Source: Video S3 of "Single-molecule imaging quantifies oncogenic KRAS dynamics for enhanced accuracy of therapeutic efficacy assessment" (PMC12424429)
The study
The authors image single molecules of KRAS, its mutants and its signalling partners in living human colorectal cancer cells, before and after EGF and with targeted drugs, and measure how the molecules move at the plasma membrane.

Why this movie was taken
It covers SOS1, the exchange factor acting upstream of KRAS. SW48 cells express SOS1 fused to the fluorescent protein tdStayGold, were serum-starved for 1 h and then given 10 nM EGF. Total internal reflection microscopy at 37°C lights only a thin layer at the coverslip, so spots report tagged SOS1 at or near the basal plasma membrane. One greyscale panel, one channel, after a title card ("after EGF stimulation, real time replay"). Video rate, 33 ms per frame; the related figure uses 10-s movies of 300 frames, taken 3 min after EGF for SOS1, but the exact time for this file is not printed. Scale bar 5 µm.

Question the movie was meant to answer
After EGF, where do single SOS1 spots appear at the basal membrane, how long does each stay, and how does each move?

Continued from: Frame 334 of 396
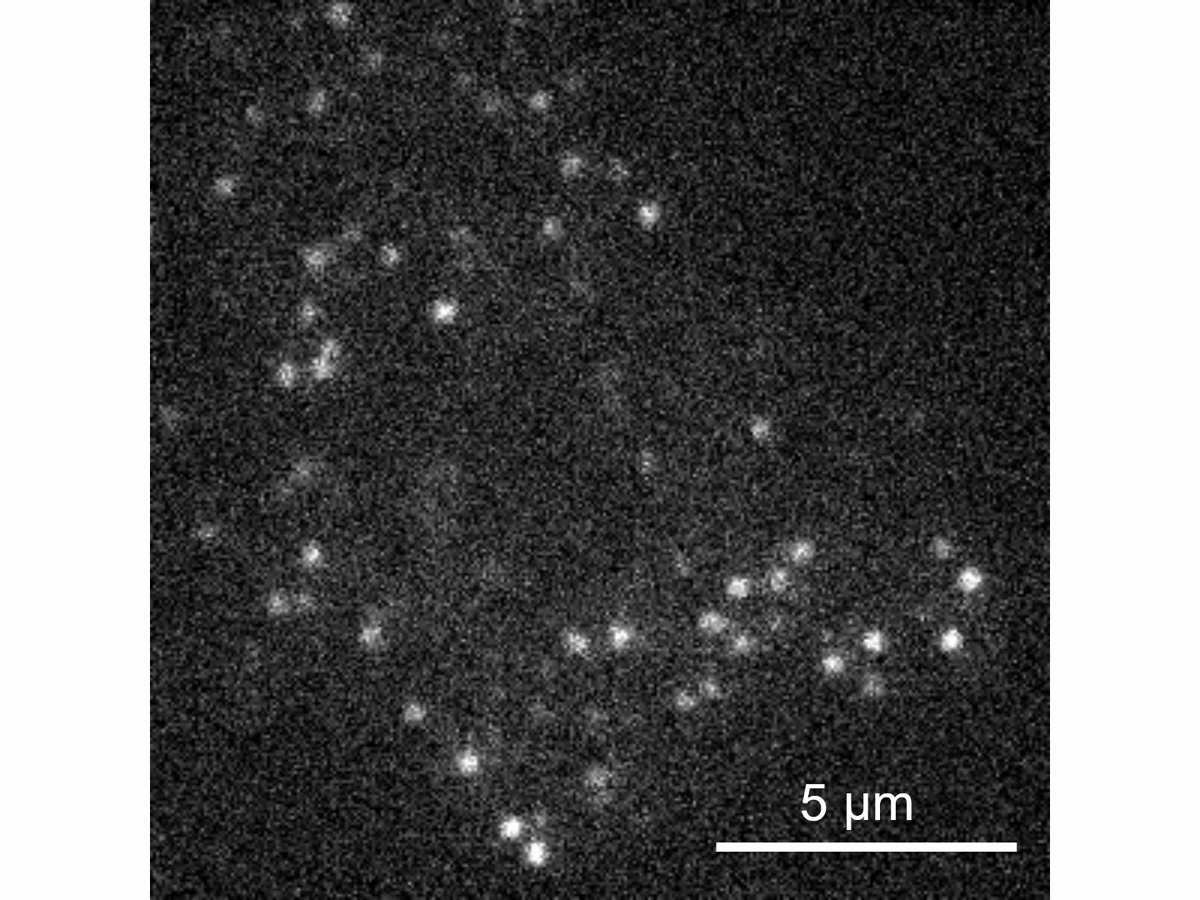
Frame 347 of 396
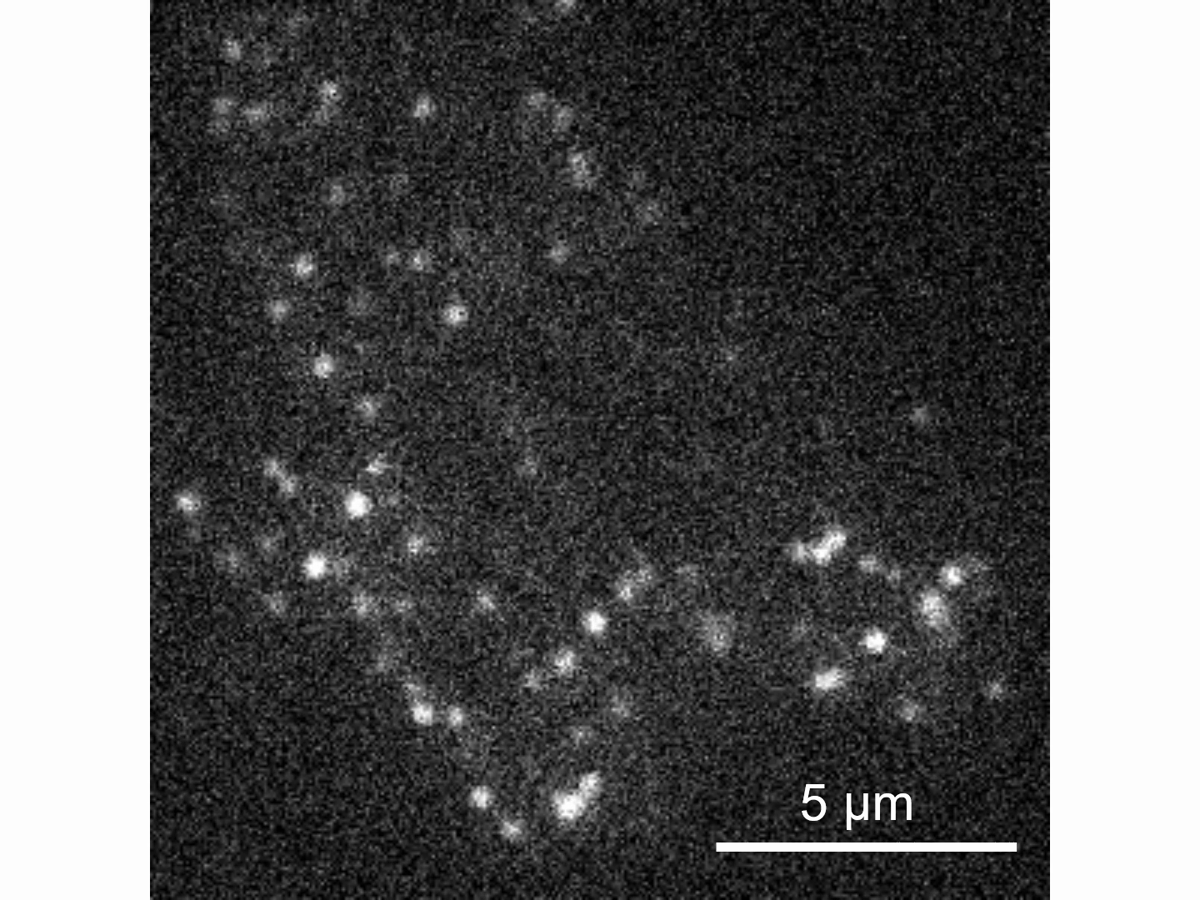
SOS1 now shows both kinds of stay side by side: gliding with a mobile partner and holding on a fixed one. In the lower body, one spot is visible at every sampled moment for about 0.37 s. Over the last 0.3 s it moves about 0.65 µm toward the left flank in small successive shifts, fading as it goes. With no large jump, one moving SOS1 is likelier than a handover, perhaps diffusing with a mobile receptor or RAS-GTP; one short path cannot establish directed transport.

By contrast, SOS1 in the inner right lobe stays within 0.1 µm throughout. An outer-lobe site is similarly steady but is vacated within the last 0.07 s, and the long-occupied upper-right-margin spot dims sharply then too.

At the lower tip, the outermost SOS1 dims, flickers and disappears after about 1.4 s, while its neighbour remains. Nearby, a new SOS1 joins a dimmer spot that has kept its place through the interval, making a bright pair for about 0.2 s. Departures therefore look independent even over sub-micrometre distances, by unbinding or bleaching, while new binding keeps the tip occupied.

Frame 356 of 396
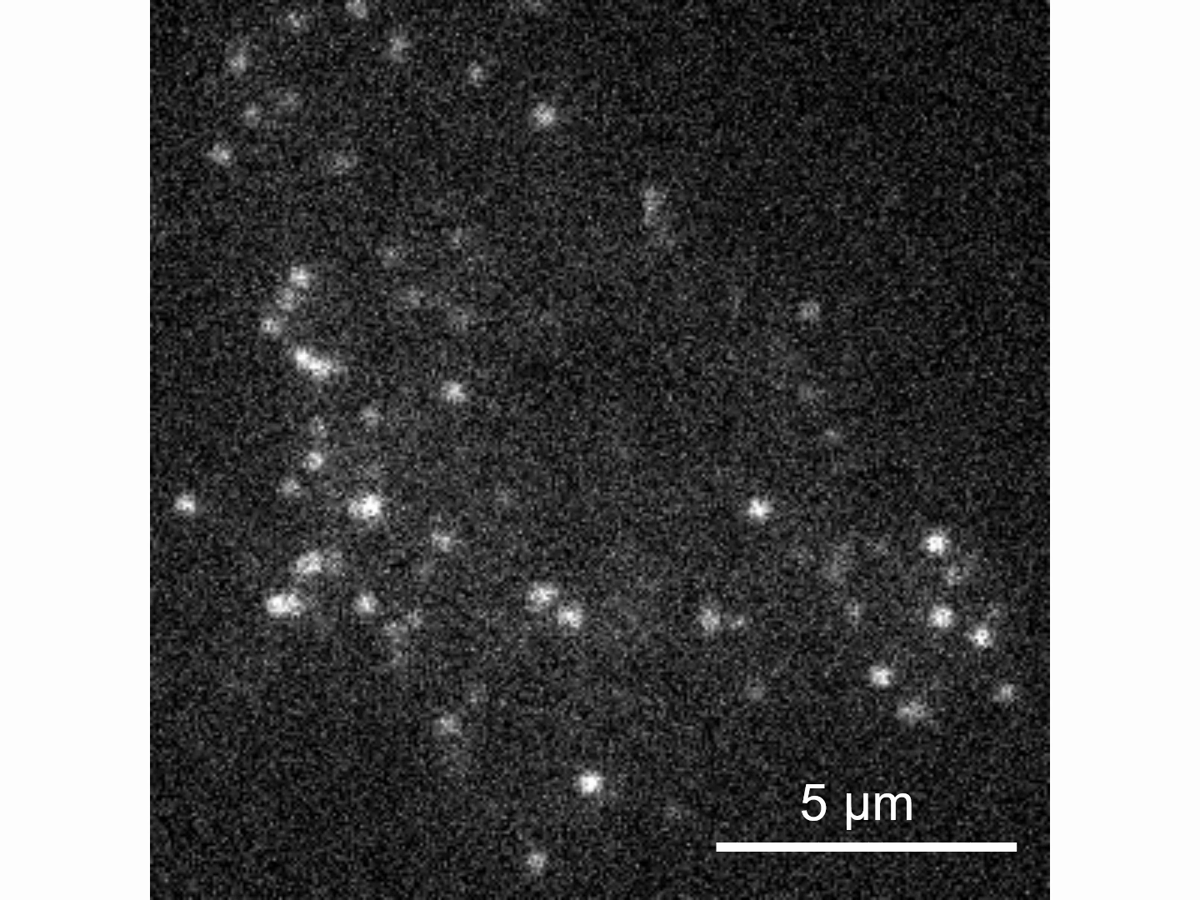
SOS1 is clearing from the lower tip without the remaining molecules shifting. Over 0.3 s the tip falls from about half a dozen spots to two. Of the bright pair noted last time, the newcomer is gone within about 0.1 s while the other stays within about 0.1 µm, having now held for more than a second. Its brightness roughly doubles late in the interval, as a second SOS1 copy arriving at the same site would do. Selective loss beside a brightening spot again favours separate unbinding or bleaching over membrane lift.

Along the upper left flank, SOS1 keeps a short curved row of sites for at least 0.2 s. At its lower end, a second spot lands about 0.5 µm from a steady one and edges closer without either brightening much, so two separately bound copies are likely.

In the lower body, two SOS1 spots end about half a micrometre apart. One creeps about 0.4 µm in small shifts, perhaps on a mobile receptor. The other shows up after an apparent jump of 0.8 µm in 0.07 s, so replacement by a new SOS1 is as plausible as movement; their approach is not evidence of pairing.

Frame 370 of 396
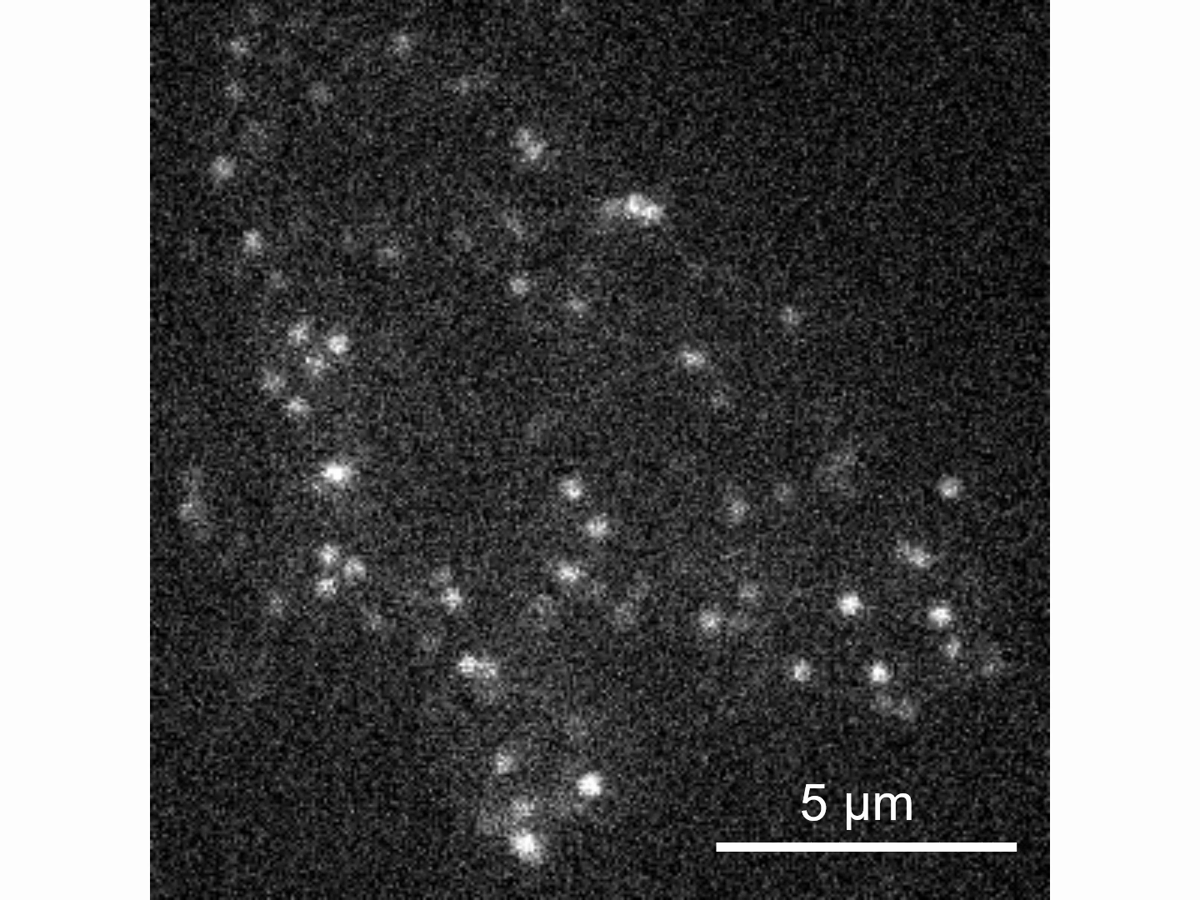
SOS1 is refilling two regions that had thinned, the lower tip and the centre, while a few holds span the gap. At the tip, the surviving bright spot stays within about 0.1 µm for all 0.46 s, at least 1.7 s in total, as others bind around it. A second bright spot appears about 0.75 µm from its earlier position within 0.1 s, so movement or replacement is possible. One spot in the lower right lobe is equally fixed.

On the upper right margin, SOS1 brightens again within 0.07 s where only faint spots remained, probably at or near the long-occupied site that dimmed earlier. Rebinding or blinking fits. It then creeps about 0.2 µm and ends as an elongated, multi-spot patch.

On the left flank, a streak over 1 µm long gives way to a bright spot near its upper end that holds for about 0.17 s. Mobile SOS1 may have been captured there, although separate arrivals would look alike. Near the centre, two sites about 1.3 µm apart hold for roughly 0.2 s, and a third spot joins.

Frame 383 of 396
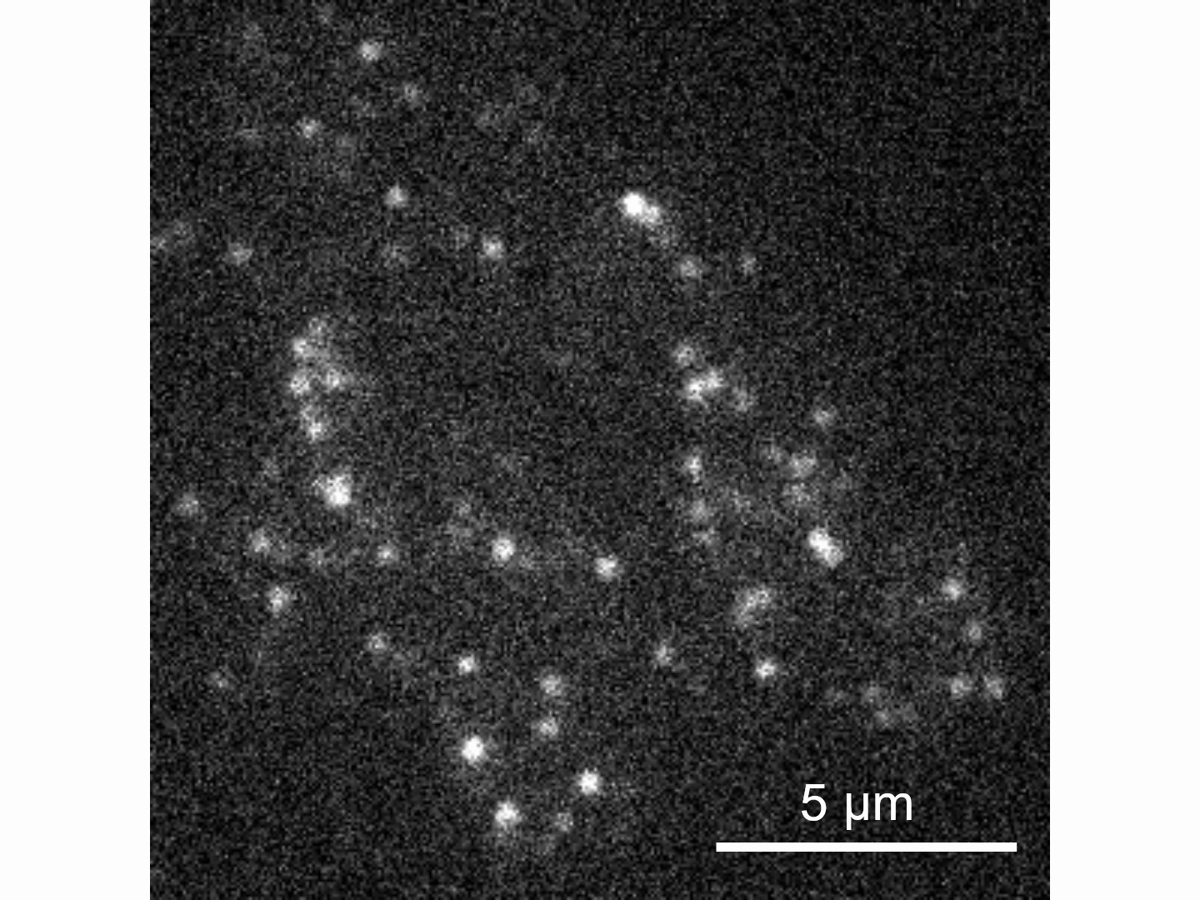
SOS1 again shows fixed and gliding stays together, most clearly in two spots seen in every view of this 0.43 s. One in the lower body keeps within about 0.1 µm, as if held on a slow receptor complex. Another, in the lower part of the right lobe, creeps about 0.6 µm toward the centre in small shifts. Because nearby sites stay put, the cell is not drifting; SOS1 is more likely riding a mobile receptor or RAS, and one short path cannot show directed transport.

At the lower tip, one bright SOS1 spot holds throughout while another is lost within 0.07 s. A newcomer appears by about 0.23 s and stays fixed, so turnover there remains local.

Several bright lobe spots and a central pair disappear by mid-interval, then SOS1 fills the right flank below the upper margin, where a bright patch persists. Local rebinding from the cytosol probably explains the refilling, although closer membrane contact could contribute.

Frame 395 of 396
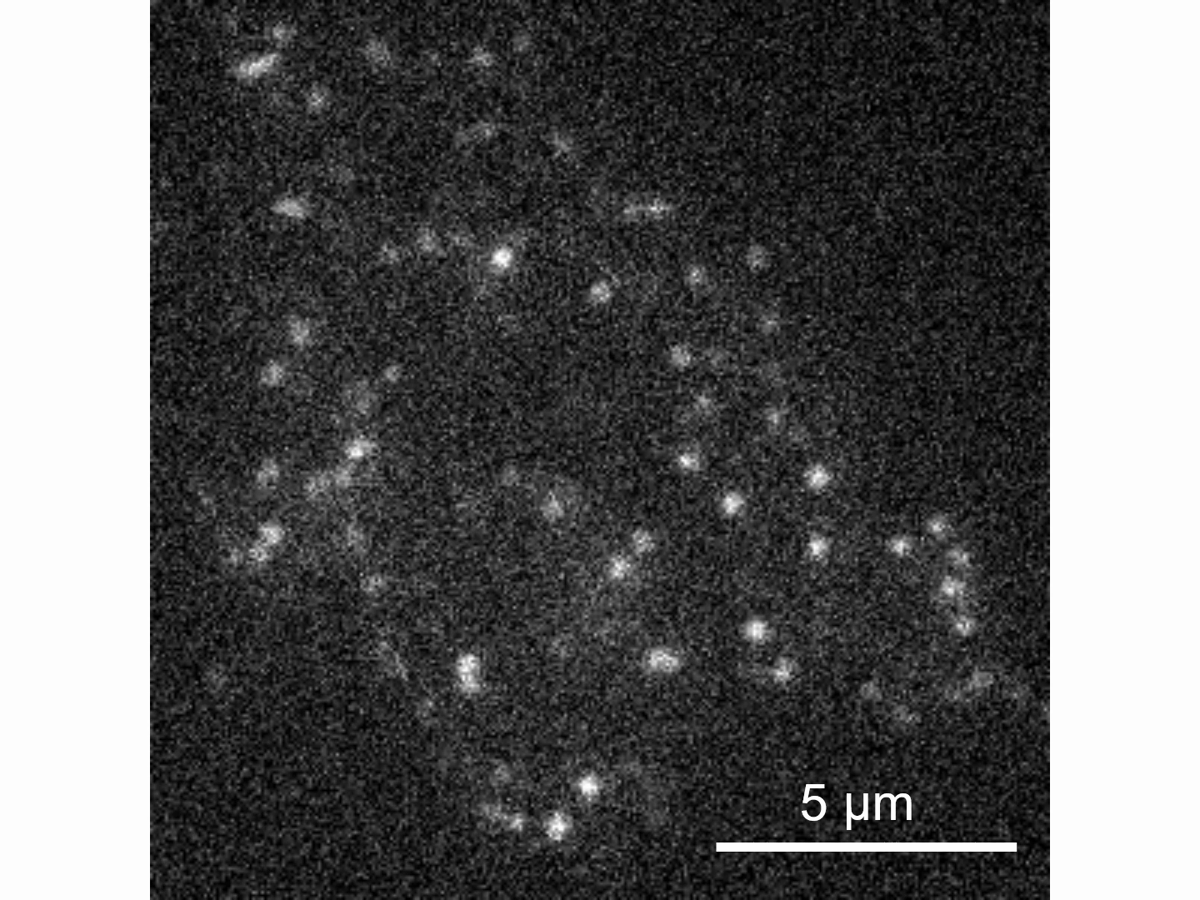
SOS1 is still binding, holding and leaving independently at the end of the recording. On the left flank, the crowded row breaks up and its brightest spot is largely lost by about 0.13 s, while new spots settle lower down. The upper-right-margin patch also fades within 0.2 s, as expected from unbinding or bleaching.

Some SOS1 stays within about 0.1 µm in every view, including an outer-lobe spot and one in the lower body, probably the site already noted there. A second copy joins the latter, sitting about 0.7 µm away, then ends about half as far off. The dim upper-interior spot is still in place after 5.7 s, lit in every frame, the longest unbroken hold here. One lower-tip site dims and recovers, again fitting rebinding or blinking. Above the centre, smeared SOS1 creeps about 0.75 µm in 0.33 s, probably on a mobile receptor or RAS.

Dozens of spots remain, so arrivals have balanced losses throughout. SOS1 signalling after EGF therefore probably rests on many scattered, mostly brief contacts, with a few held for seconds or used repeatedly, rather than one stable platform.

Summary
SOS1 reaches KRAS by moving from cytosol to membrane, where it loads GTP onto RAS. After EGF, GRB2 is known to dock it on phosphorylated receptors; lipids and RAS-GTP can also hold it. Following the title card, about 10 s of one SW48 cell is shown (file time about 3–13 s), already carrying about 70 SOS1 spots at its basal membrane.

About four fifths of the bright spots are replaced within 0.7 s, yet the number stays near 72 per frame, so new binding balances unbinding and bleaching. The right lobe is emptiest near 4.6 s and refilled by 5.0 s; the lower tip crowds near 6, 9.5 and 10.5 s and thins in between. These swings are no larger than independent arrivals and departures would give: scattering the same stays randomly in time produces equal or larger ones. A few sites stay lit for 2–6 s, several dropping to about half brightness in one step, as when one fluorophore or one copy is lost. The movie does not report receptor, GRB2 or KRAS activity.

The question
Largely. SOS1 appears across the attached membrane, at about 0.6–0.7 spots per µm² on the flanks, right lobe and lower tip against 0.24 in the centre. Of stays lasting at least 0.17 s, 30% exceed 0.5 s, 8% exceed 1 s and 2% exceed 2 s; the longest lasts 5.7 s and is still there at the end (frames 222–395). One departure rate fits poorly, two (about 0.1 and 0.5 s) fit better. Among spots followed for over a third of a second, the median shift in that time is about 0.18 µm; 28% move less than 0.1 µm and 21% more than 0.3 µm.

True unbinding and diffusion rates stay unsettled: crowding breaks or joins tracks, steps above 0.25 µm per frame were not followed, and bleaching, blinking and rebinding affect durations. With no pre-EGF view, the effect of EGF cannot be judged.

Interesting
1. SOS1 seems to reuse sites: a left-flank spot vanishes and one of the same brightness returns within about 0.1 µm (frames 266–275). Within a second of a long stay ending, a new stay starts within 0.15 µm about twice as often as at the same place at distant times (0.18 against 0.10 per second). A receptor complex may serve several SOS1 molecules in turn. Moderate confidence, since blinking or broken tracks could mimic this. Two-colour tracking with EGFR or GRB2, plus blinking controls in fixed cells, would test it.

2. The centre stays sparse while the flanks are occupied. The haze between spots is not weaker there, which argues against central membrane lying farther from the glass, though cell thickness also affects haze. Receptor activity or adhesion could favour the rim. The pattern is clear, its cause uncertain. A membrane marker with phosphorylated-EGFR or adhesion labelling would help.

3. Most stays look too short to activate SOS1. On reconstituted membranes, full-length SOS needs tens of seconds after recruitment to release its autoinhibition (PMC11480760), and EGFR-GRB2 condensation enhances RAS activation by SOS (PMC9181613). If cells behave similarly, the rare long holds may do most of the signalling. This is a guess; release may be faster in cells. Tracking SOS1 together with a RAS-GTP sensor for a minute or more would test it.

